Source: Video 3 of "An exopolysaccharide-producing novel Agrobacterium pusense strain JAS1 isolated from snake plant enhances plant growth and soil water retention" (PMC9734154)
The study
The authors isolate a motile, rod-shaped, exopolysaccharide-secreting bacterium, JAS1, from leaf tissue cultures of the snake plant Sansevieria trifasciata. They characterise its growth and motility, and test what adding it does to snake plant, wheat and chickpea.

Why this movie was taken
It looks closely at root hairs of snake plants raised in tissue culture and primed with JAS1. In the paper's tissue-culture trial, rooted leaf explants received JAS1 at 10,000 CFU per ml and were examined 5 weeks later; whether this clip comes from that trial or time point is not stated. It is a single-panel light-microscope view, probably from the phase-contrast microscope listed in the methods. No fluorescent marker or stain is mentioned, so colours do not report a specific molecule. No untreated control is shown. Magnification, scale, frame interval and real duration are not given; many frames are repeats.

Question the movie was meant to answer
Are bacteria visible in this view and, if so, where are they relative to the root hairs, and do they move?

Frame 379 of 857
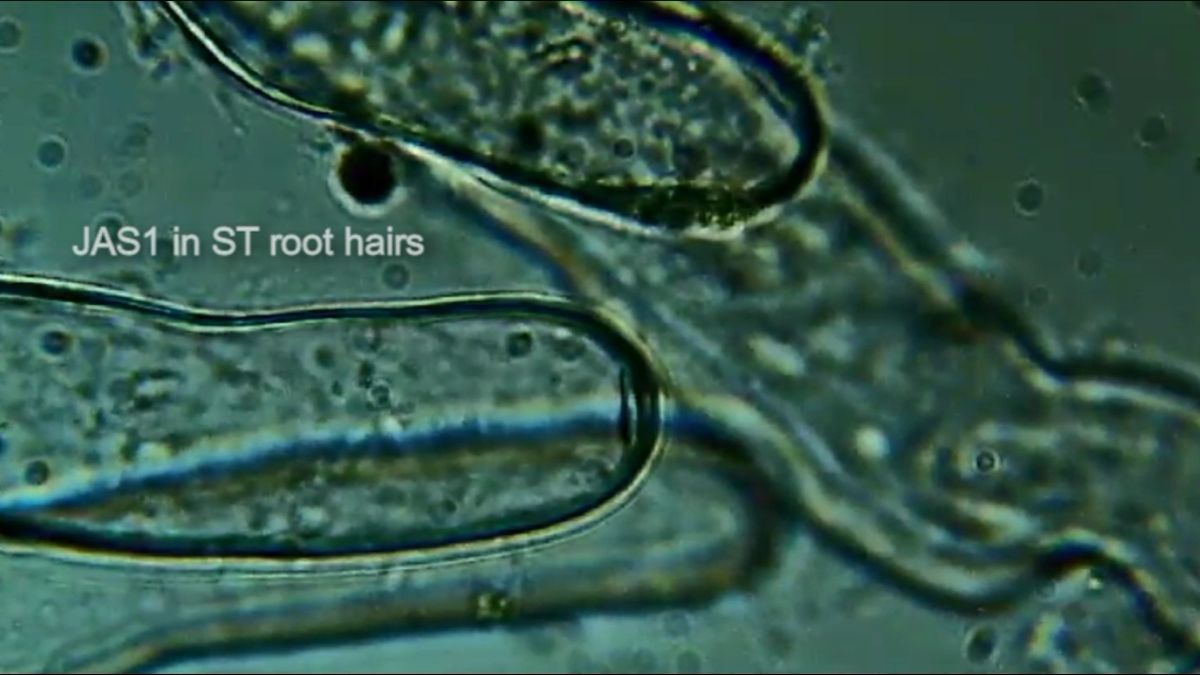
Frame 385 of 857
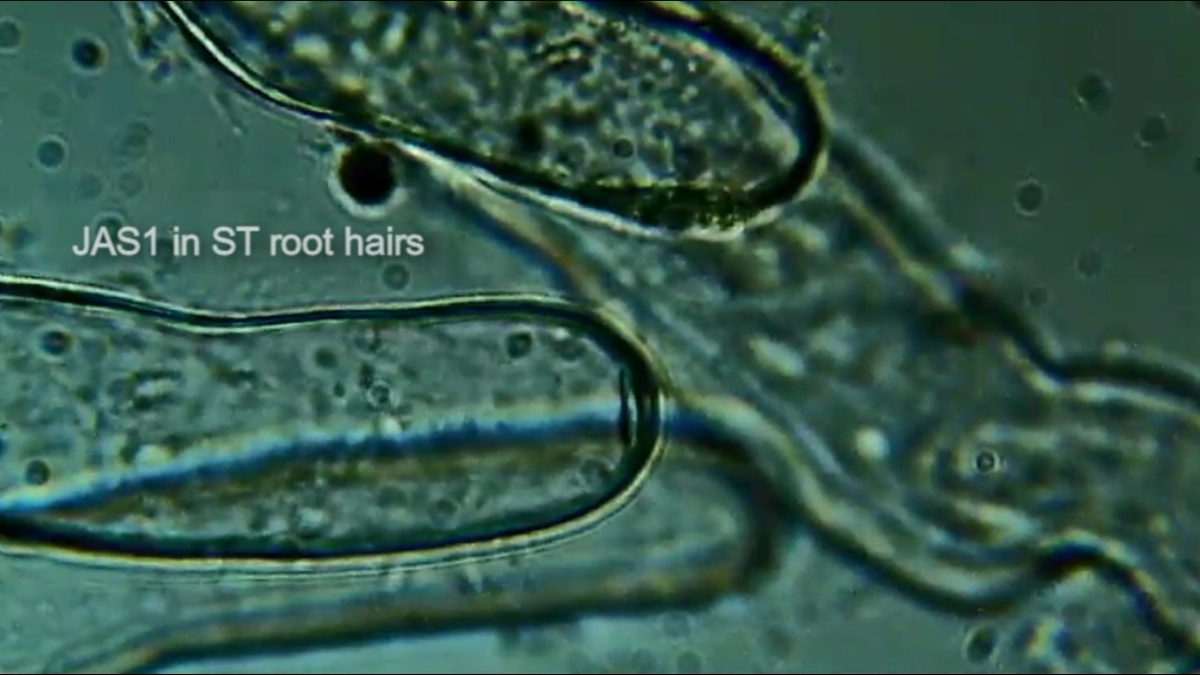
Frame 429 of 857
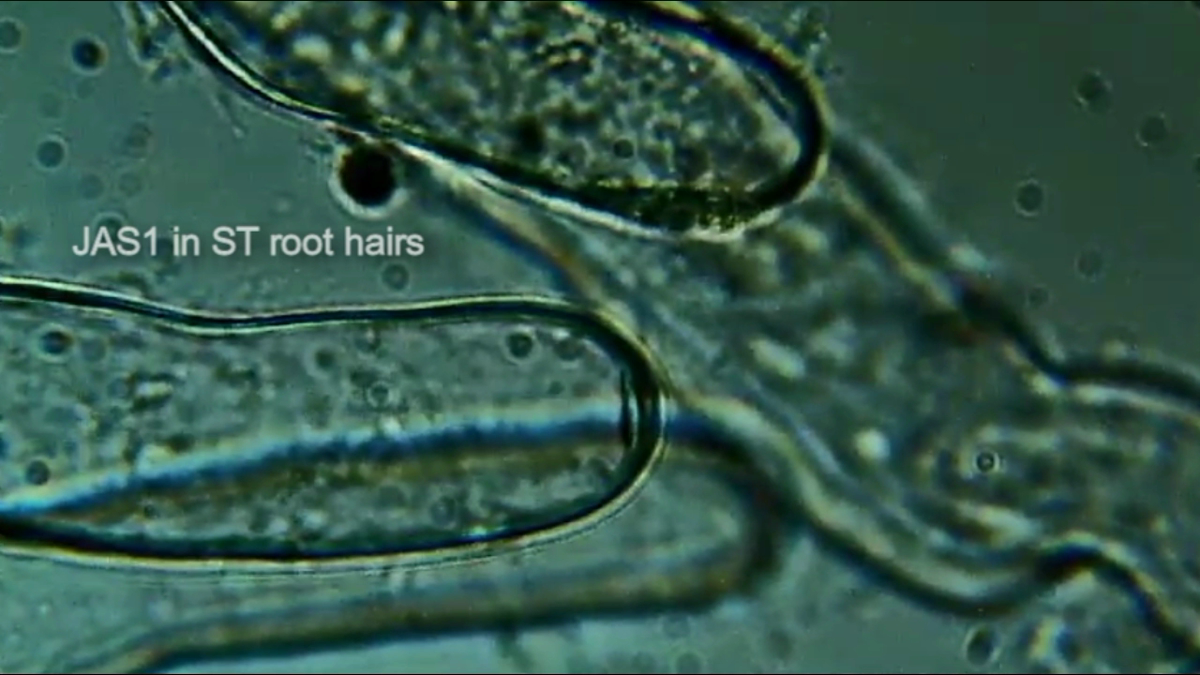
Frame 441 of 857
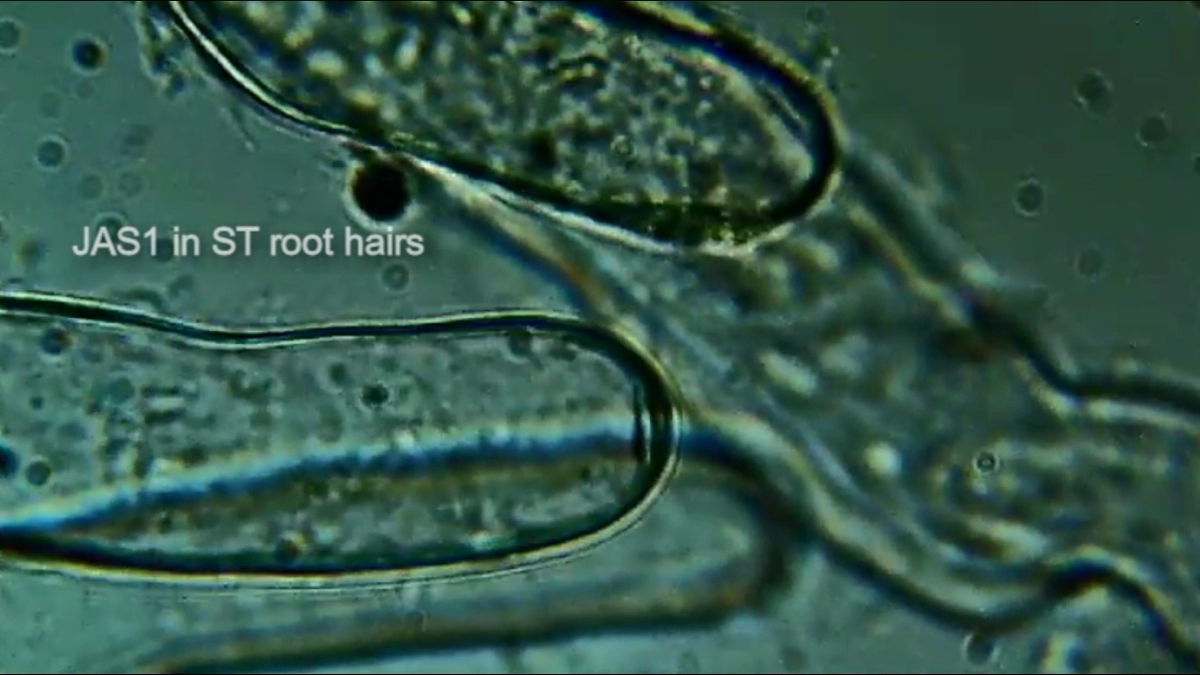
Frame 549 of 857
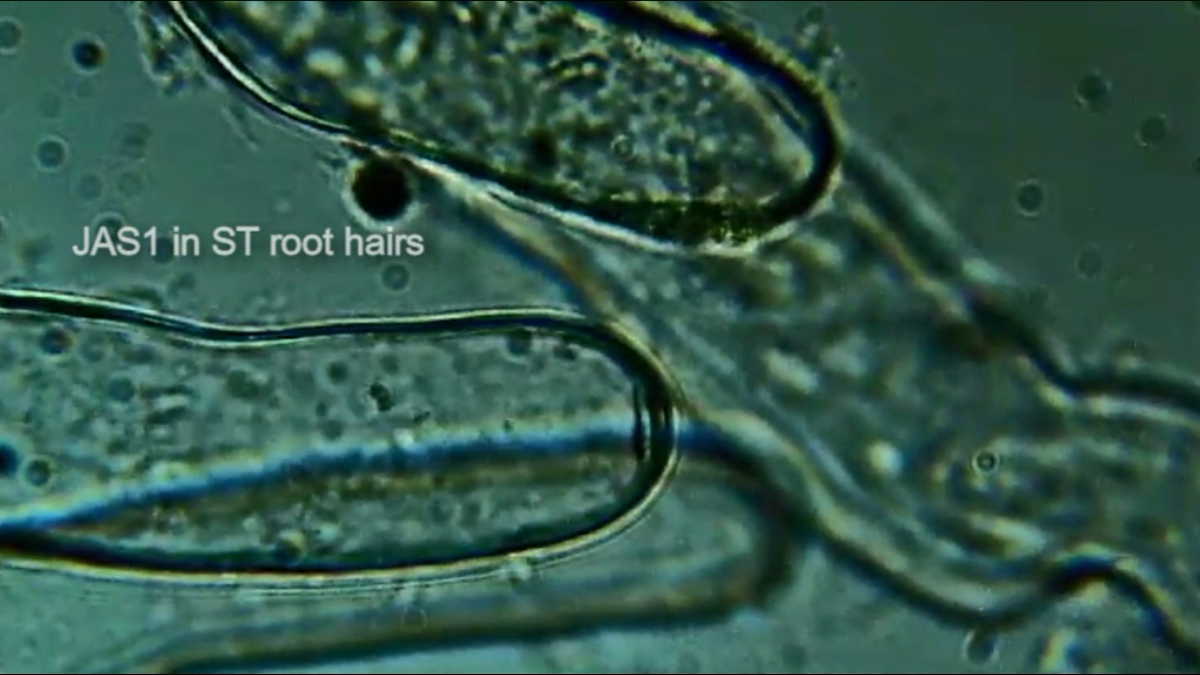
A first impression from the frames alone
One loose cluster seems to shuttle between two resting places. Seen: a bright and dark cluster over the lowest hair's edge is gone in one image step at 385, and a bright body then appears nearer the middle hair. Bright material rests at that hair's lower wall until about 549. A lobed cluster leaves the wall by 563 and is back over the lowest hair's edge by about 587-611. It later lies at the middle hair's wall again to the end. Its brightness and outline change as it moves. Inference: this is probably one clump on a flexible tether or with weak reversible adhesion, carried or turned by fluid. A few JAS1 cells in exopolysaccharide would fit, and so would debris. The return to the same places is the unusual part, because free drift would not be expected to revisit them.

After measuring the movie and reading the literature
One clump leaves and revisits a root-hair wall
In this single movie, one small clump beside a snake-plant root hair appears to jump to the hair wall, sit still, swing back and return, as a loosely held particle might, but neither the tether nor any bacteria in it were shown.

What the movie cannot test comes first. There is no bacterial label, polysaccharide stain, flow tracer, scale or untreated control, and the paper's other two movies show no root hairs. The proposed arc test failed. What follows concerns one clump in one movie.

The movement is real. For about 290 file frames the clump barely moves over the edge of the lowest hair. At 385 it leaves in a single image step, with a slight jog of the whole field, and moves to and across the wall of the middle hair. The first reader thought it rested there. In fact the bright patch lies across the wall, in projection over the hair, at about 403-443, disappears at 445-451, and a body appears on the wall about 20-30 px away at 453. That body is motionless in 14 images. It then peels away at 545-585, moving in 6 of 6 steps while hairs drift 0.2 px or less and five other patches stay quiet. It settles at almost the height where it began. After 605 it approaches the wall again, but stage and focus are being moved. So there is one clean return, and a second visit to the wall that handling could have caused.

The tether is inferred. A dark spot persists on the middle hair's wall in 79 of 87 images, also when the clump is away, but a similar spot lies elsewhere. By eye, a faint line joins spot and clump at times. A path test found a darker line than controls in 15 of 19 images, but it failed at 637-659, and in the earlier images the path may include the clump itself. I therefore do not count a thread as shown. A short flexible link with brief sticking remains my preferred reading at 45%. An untethered clump washed about between hairs (30%) and several bodies (15%) remain open; the gap at 445-451 speaks for the latter.

Nothing identifies the clump as JAS1. The paper cites this movie only for bacteria within root hairs. This clump lies outside, or overlaps a hair in projection, so it neither supports nor refutes that claim. None of the six figures opened shows hairs at this magnification.

The behaviour would not be new in kind. Agrobacteria form cellulose-held aggregates and can bind reversibly (PMC4046570), and anchored flocs stretch and recover in oscillating flow (PMC4538384). My searches did not turn up the same thing on a root hair, but debris on a mucilage strand would look the same. Labelled bacteria, a polysaccharide stain and tracer beads would decide it.

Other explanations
1. Untethered clump in the gap between hairs, washed to and fro and sticking reversibly: about 30%. For: motion near handling at 299, 385, 435-443 and after 605; no thread established. Against: the 545-585 return happens in a still field; still hairs do not exclude local flow.

2. Two or more bodies passing the same place: about 15%. For: the gap at 445-451 and the different shapes. Against: 545-605 is stepwise continuous; two comparable bodies never seen together.

3. Cluster moved by live swimming cells: about 6%. For: motion in a still field. Against: 14 images at rest with SD under 0.5 px; no cells resolved.

4. Drift, focus or editing as the whole cause: about 4%. Against: flat controls at 391-413 and 545-585; at 383-387 the mid-hair residual is 3.7 against a median of 3.4, so no sign of a long cut. A short cut at 385 is not excluded.

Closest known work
Nearest for the organism: PMC4046570 (opened, passages). Agrobacterium binds root hairs by one pole or sideways; cellulose fibrils form aggregates, free or plant-bound; without the unipolar polysaccharide or cellulose, binding appears reversible. Same: genus, root hairs, aggregates. Different: no moving clump in the passages read.

Nearest for the motion: PMC4538384 (opened, passages). Bacterial flocs stuck to micropillars stretch and recover under oscillating flow. Different: Pseudomonas, labelled, controlled flow.

PMC12727192 (opened, passages): single-pole attachment of labelled Bradyrhizobium to root hairs. Different: single cells, no clump motion in the passages read.

PMC9734154 (source, opened in passages): claims colocalisation only.

PMC4997318 (not opened, abstract opening only): deformation and failure of streamers.

What is left as new: at most one unlabelled clump leaving and revisiting a root-hair wall; no new mechanism.

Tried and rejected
- Stage drift or refocus as full explanation: rejected for 391-413 and 545-585.
- Long time cut at 385: no sign; short cut not excluded.
- Arc fit: unusable, background fails after wall focus changes.
- Centroids after 545 in a check: contaminated; replaced by tracking below the wall. The earlier statement of confinement within 46 px over the whole track is withdrawn; below-wall centroids lie 14-41 px from the spot, but that mask cannot see excursions into the hair.
- Anchor SD of 2 px: limited by the 508-522 search window; replaced by the unrestricted search in a check.
- Thread test: 15 of 19, but fails at 637-659 and is confounded at 565-605, so not counted as shown.
- Correlation with drift as evidence for flow: rejected, control correlates more strongly.
- Other attached material: wall bristles and the upper-hair clump change much less in the same steps.
- Other movies: no root hairs.

